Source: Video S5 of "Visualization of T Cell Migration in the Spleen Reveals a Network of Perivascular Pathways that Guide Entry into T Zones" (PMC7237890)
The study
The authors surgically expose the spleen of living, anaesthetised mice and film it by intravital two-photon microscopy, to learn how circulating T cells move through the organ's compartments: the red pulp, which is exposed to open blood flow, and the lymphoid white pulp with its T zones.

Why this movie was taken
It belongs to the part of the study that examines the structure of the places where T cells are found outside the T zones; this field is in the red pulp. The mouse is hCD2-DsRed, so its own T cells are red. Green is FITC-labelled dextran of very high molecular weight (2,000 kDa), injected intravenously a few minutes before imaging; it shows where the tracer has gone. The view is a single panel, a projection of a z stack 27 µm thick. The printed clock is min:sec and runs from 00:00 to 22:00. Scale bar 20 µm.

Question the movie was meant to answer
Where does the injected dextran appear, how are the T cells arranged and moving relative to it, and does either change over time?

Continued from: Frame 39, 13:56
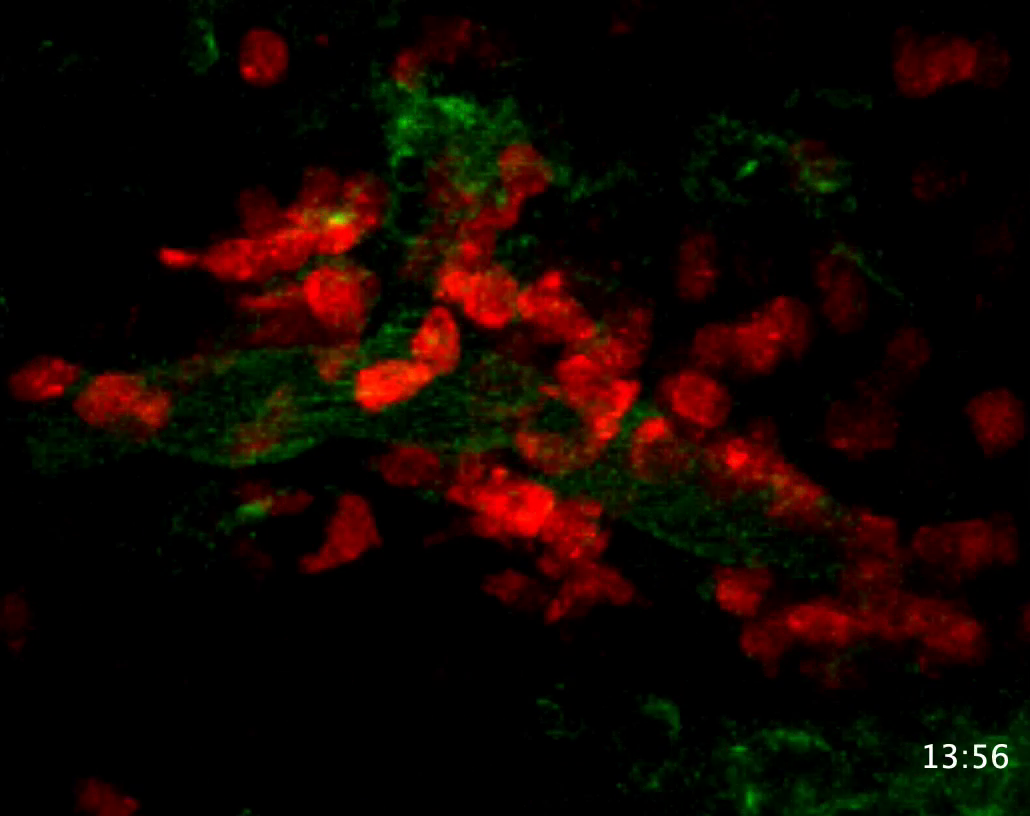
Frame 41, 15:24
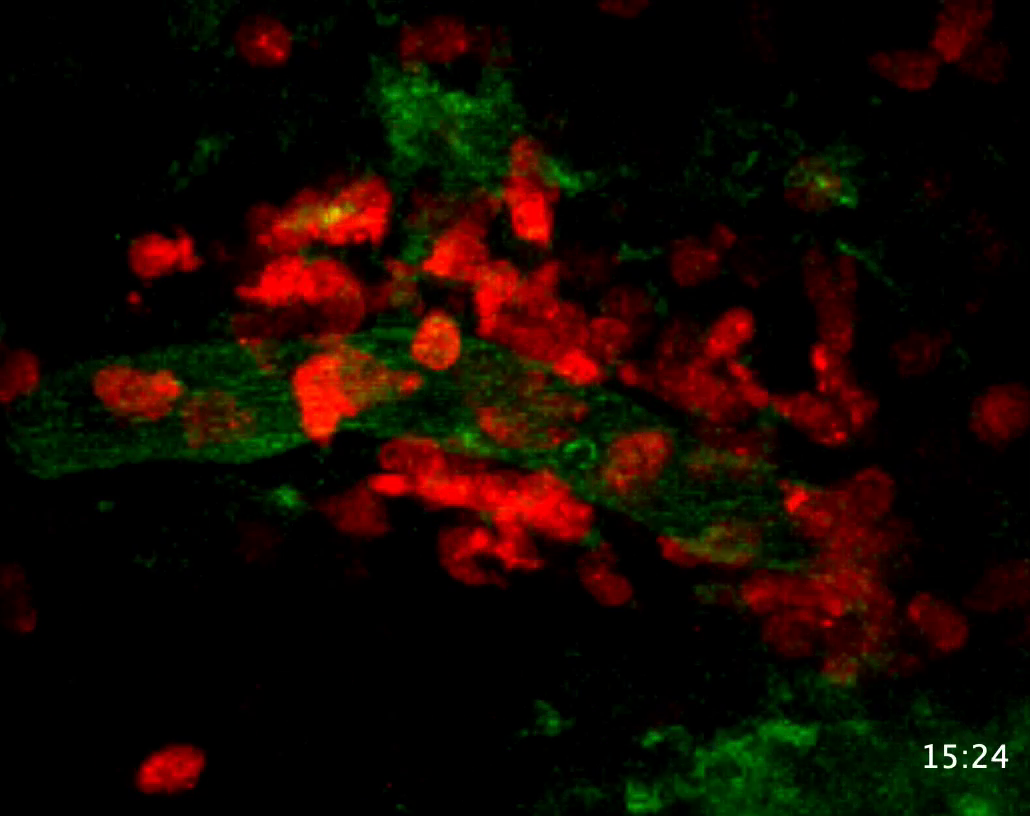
The lead T cell of the file is crawling along the vessel more than across it. Its front advanced about 13 µm toward the far end between 13:56 and 15:24, broadening on the way. By 15:24 it had also put a point across the flow axis to the concave edge, with a narrow tail behind, although an overlapping cell could contribute to that shape. Its main path still follows the vessel axis, with the point perhaps a probe sideways. The follower stayed at the branch mouth and rounded up, so the two parted: a shared path does not bind cells together.

Across the vessel, the concave clump closed up and stretched along the wall, recreating the earlier file and suggesting a guiding perivascular layer. The convex crowd instead loosened from its wall: by 15:24 T cells cover about a third of the nearest 10 µm, down from nearly half. A T cell at the edge of the convex cluster broke away by 14:40, then shortened and put out small protrusions.

Dextran brightens along the whole lumen and in the broad outer area together, which favours a depth shift over renewed flow at one end. The concave tissue stays almost tracer-free apart from small isolated spots, probably local uptake.

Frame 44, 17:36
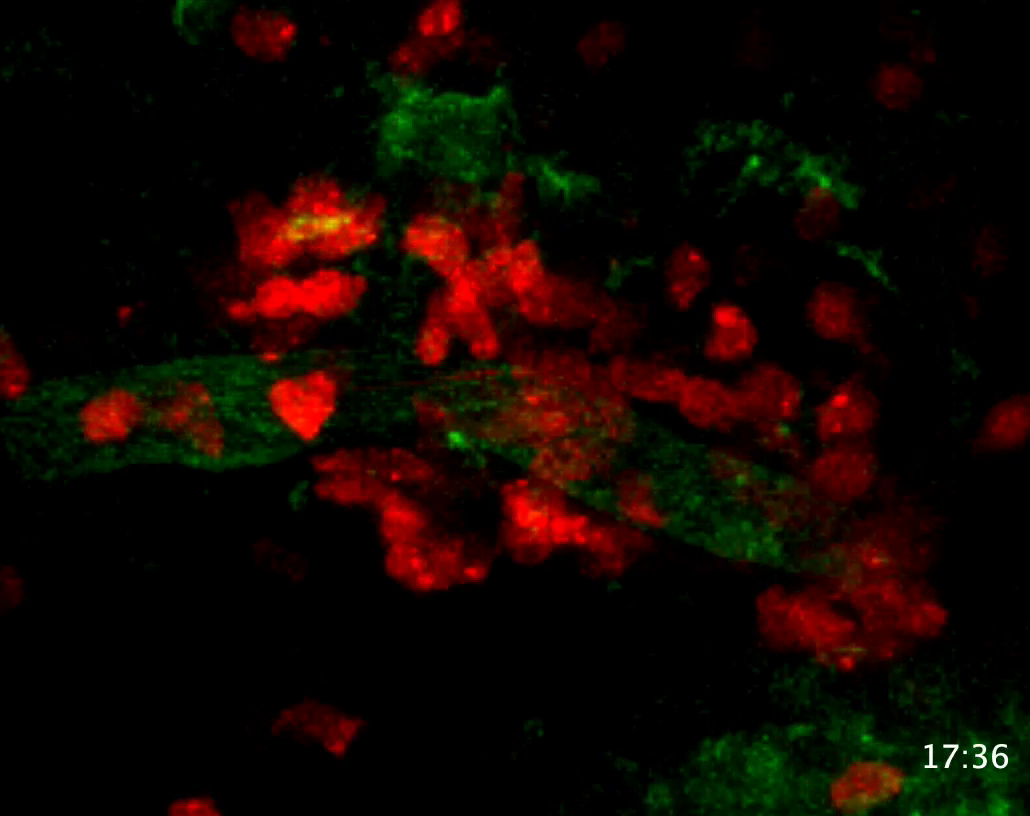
The T cells keep trading places around the vessel, and the lead cell has stalled halfway. By 16:08 a dimmer neighbour parted from it, so the narrow tail I described was largely that second cell. The lead cell then shortened to a compact wedge, still pointing toward the concave edge, and held its place, so it has not completed a crossing. Its follower stayed at the branch mouth, was joined by another cell at 16:52, and now both seem drawn into the convex cluster.

Nearer the tapering end, more T cells spread over the lumen, almost bridging the two flanks. The concave file split in two, and one part now trails into tracer-free tissue, so any guiding layer there does not hold cells at the wall.

From 16:52 a T cell overlies the broad dextran area away from the vessel and lingers, suggesting it is adherent or crawling rather than carried by blood. Mid-lumen dextran is dimmer, perhaps from depth or filling, without spread into the concave tissue.

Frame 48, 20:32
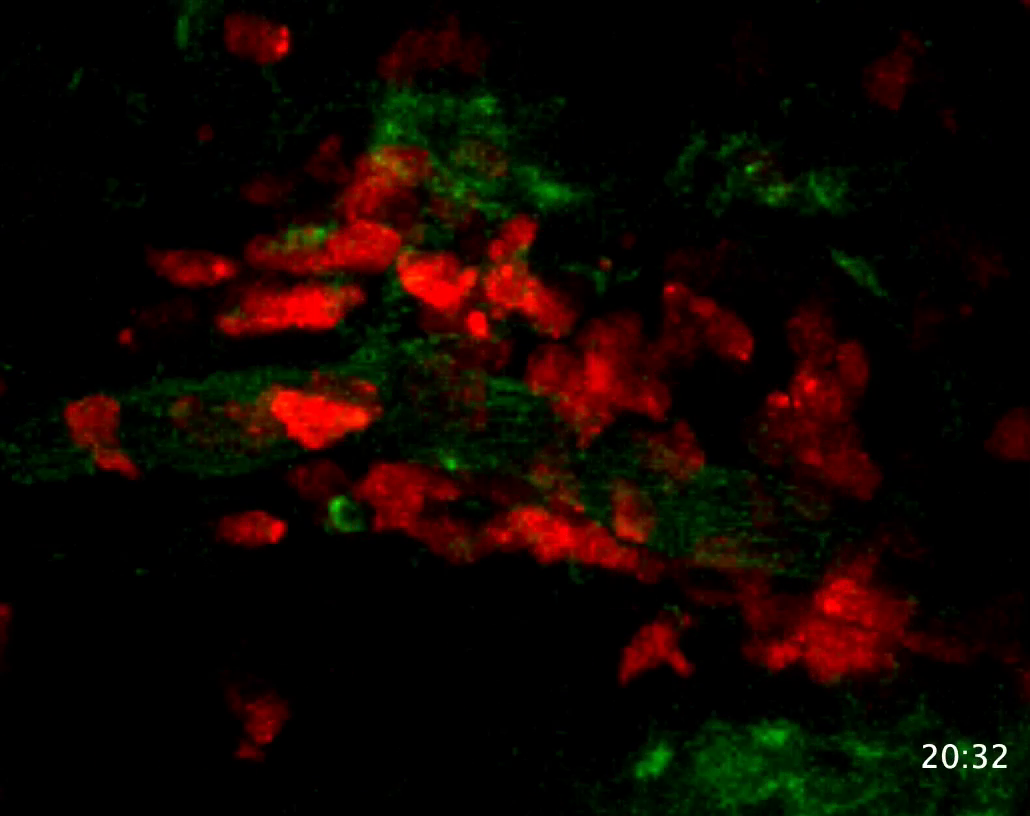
The T cells continue to rearrange around the vessel without clearing from it, and the lead cell reverses. By 18:20 it had crept about 7 µm farther toward the far end and rounded, then paused. By 19:48 it was stretched obliquely toward the concave edge and already heading back toward the branch mouth. By 20:32 it had returned about 11 µm and lay more along the vessel, so it is searching along the wall rather than completing a crossing. The cover that nearly bridged the flanks has mostly withdrawn toward the convex side, showing again that such bridges are brief.

At the side branch, T cells from the two convex clusters linked into a chain over the dextran by 19:04, and others reached the tracer-rich area beyond, so the branch too is probably a crawling route. The concave clump broke up, shedding one cell along the wall, then re-formed as a file.

T cells curled around a small dextran spot there at 18:20; it now appears as a ring. It moved about 11 µm along the wall toward the tapering end in this interval, so it is probably tracer carried by a crawling phagocyte rather than a fixed pocket, though T cells could be pushing it. The surrounding tissue stays dark, arguing against a leak. The T cell over the broad dextran area has left view after 18:20, so its stay was temporary.

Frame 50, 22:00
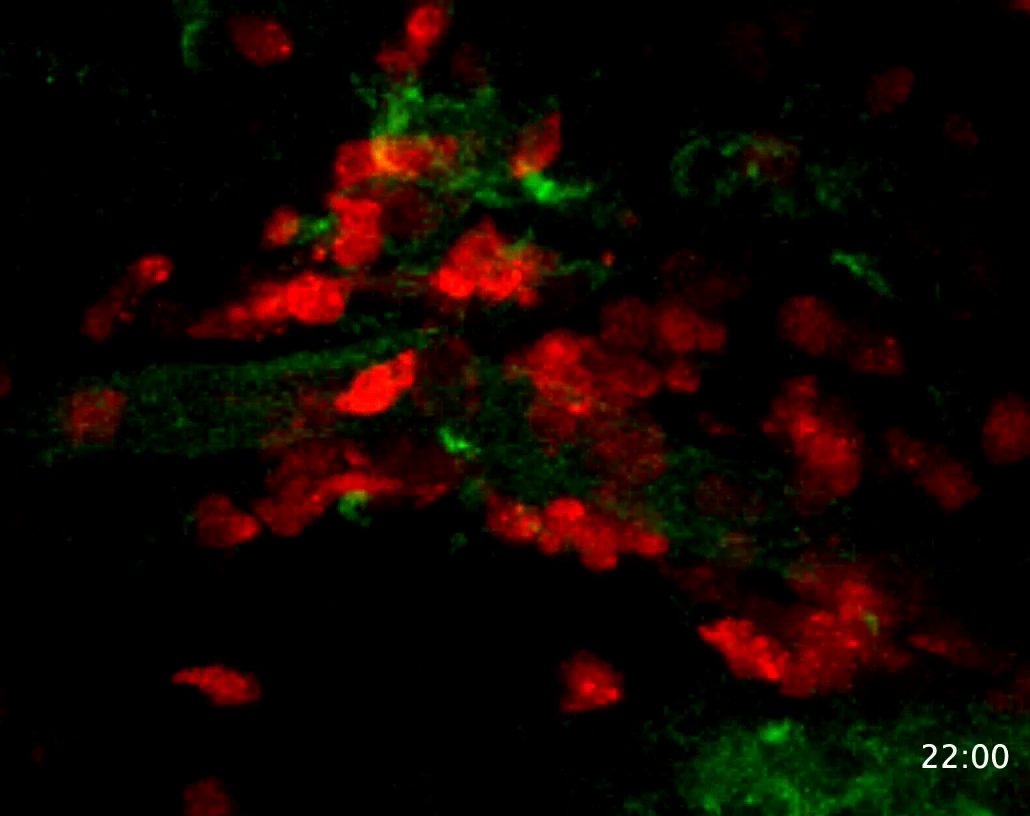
The lead T cell keeps returning toward the branch mouth and has not crossed the vessel. It crept a further 13 µm that way, narrowing by 21:16 and facing the convex flank with a tapered end by 22:00. A chain of T cells linked the branch cluster to the main convex crowd at 21:16, then broke as the branch cells compacted.

On the concave side, T cells bunched over the small dextran ring, then one stretched along the wall. The ring shifted only about 4 µm, but in the same direction as before, which fits a slowly crawling phagocyte better than a fixed pocket. Farther out, a T cell elongated into a thin shape and shortened, while another crept away from the wall.

Over 22 minutes, individual T cells change partners and direction with no net drift of the population. The crowd persists around the vessel, probably on perivascular stroma, though cover of the nearest 10 µm on the convex side has thinned from about half to a quarter; depth may contribute. Dextran remains in the vessel, branch and patches. Lumen signal is about a fifth of its starting level while the broad outer area has kept about nine-tenths, and tracer has not built up in the concave tissue. This supports a partly sheltered niche there, but on the convex side the projection cannot separate T cells from tracer. No entry into a T zone is shown.

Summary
In the spleen's red pulp, a vessel retains 2,000 kDa dextran while T cells crowd around it. At 00:00 dextran fills a smooth-edged lumen about 20 µm wide, plus patches beyond the convex side and a broad area away from the vessel. From 00:44 the lumen is mostly streaked, probably by passing red cells. The T cells crawl at several micrometres per minute, change shape and move both across and along the flow axis, so they are probably outside the wall rather than carried by blood. They spread over the vessel at 04:24, withdrew by 05:52, and formed a file along the concave wall at 08:04. A fill that began in the tapering half at 08:48 made a side branch clear at 09:32. T cells lined up beside it by 13:12. One led onto the vessel, crawled along it toward the far end, touched the concave edge at 15:24 without crossing, turned back after 19:04 and returned about 25 µm by 22:00. The crowd persisted but loosened from the convex wall after 14:40. A perivascular stromal scaffold could explain this, but none is labelled; in the mouse white pulp, perivascular reticular cells are known around central arteries (PMC6465367).

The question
The movie answers partly. Dextran appears in the vessel, a side branch, patches and the broad outer area. T cells concentrate within about 20 µm of the vessel and around the branch, with few over the broad area (00:00, 09:32, 22:00). They move actively with no measurable net direction, and their arrangement changes throughout (04:24, 15:24, 22:00). Lumen signal falls to about a third by 04:24 and a fifth by 22:00, while the outer area stays nearly as bright. The fill at 09:32 briefly restores almost the starting level, so the early dimming probably reflects how plasma and red cells fill the vessel more than loss of tracer; clearance or depth may add to it later. Dextran does not build up in the concave tissue, where T cells sit beside the wall in nearly tracer-free space. This supports a perivascular niche sheltered from free flow there. On the convex side, the 27 µm projection cannot separate T cells from tracer. The movie does not show T zone entry.

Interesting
1. T cells repeatedly align into files along the concave wall (08:04, 15:24, 20:32). Cover of the nearest 10 µm doubled from about a fifth at 05:52 to about two-fifths at 08:04; the later files re-formed mostly from cells already there. The wall may carry a lasting guide layer; moderately confident, though contact between T cells could also align them. Imaging labelled stroma with single-cell tracking, then disrupting the stroma, would test this.

2. The lead T cell advanced along the vessel for over 30 µm, paused, then reversed (11:44 to 22:00), while others came and went. Cells may search along the wall before committing to a direction, or the cues here may be weak. The reversal is clear, its cause unknown. Longer three-dimensional tracking, with chemokine receptor signalling blocked, could separate these.

3. A small dextran spot, ring-like by 20:32, moved about 25 µm along the concave wall toward the tapering end (13:56 to 22:00, about 3 µm per minute), while another bright spot at the lumen's concave edge stayed fixed from 15:24. The moving one is probably tracer carried by a crawling phagocyte that T cells touch, though T cells could be pushing it and its identity is unlabelled; low to moderate confidence. Macrophage and endothelial labels with thin optical sections would identify both, and phagocyte depletion would show whether T cells depend on them.

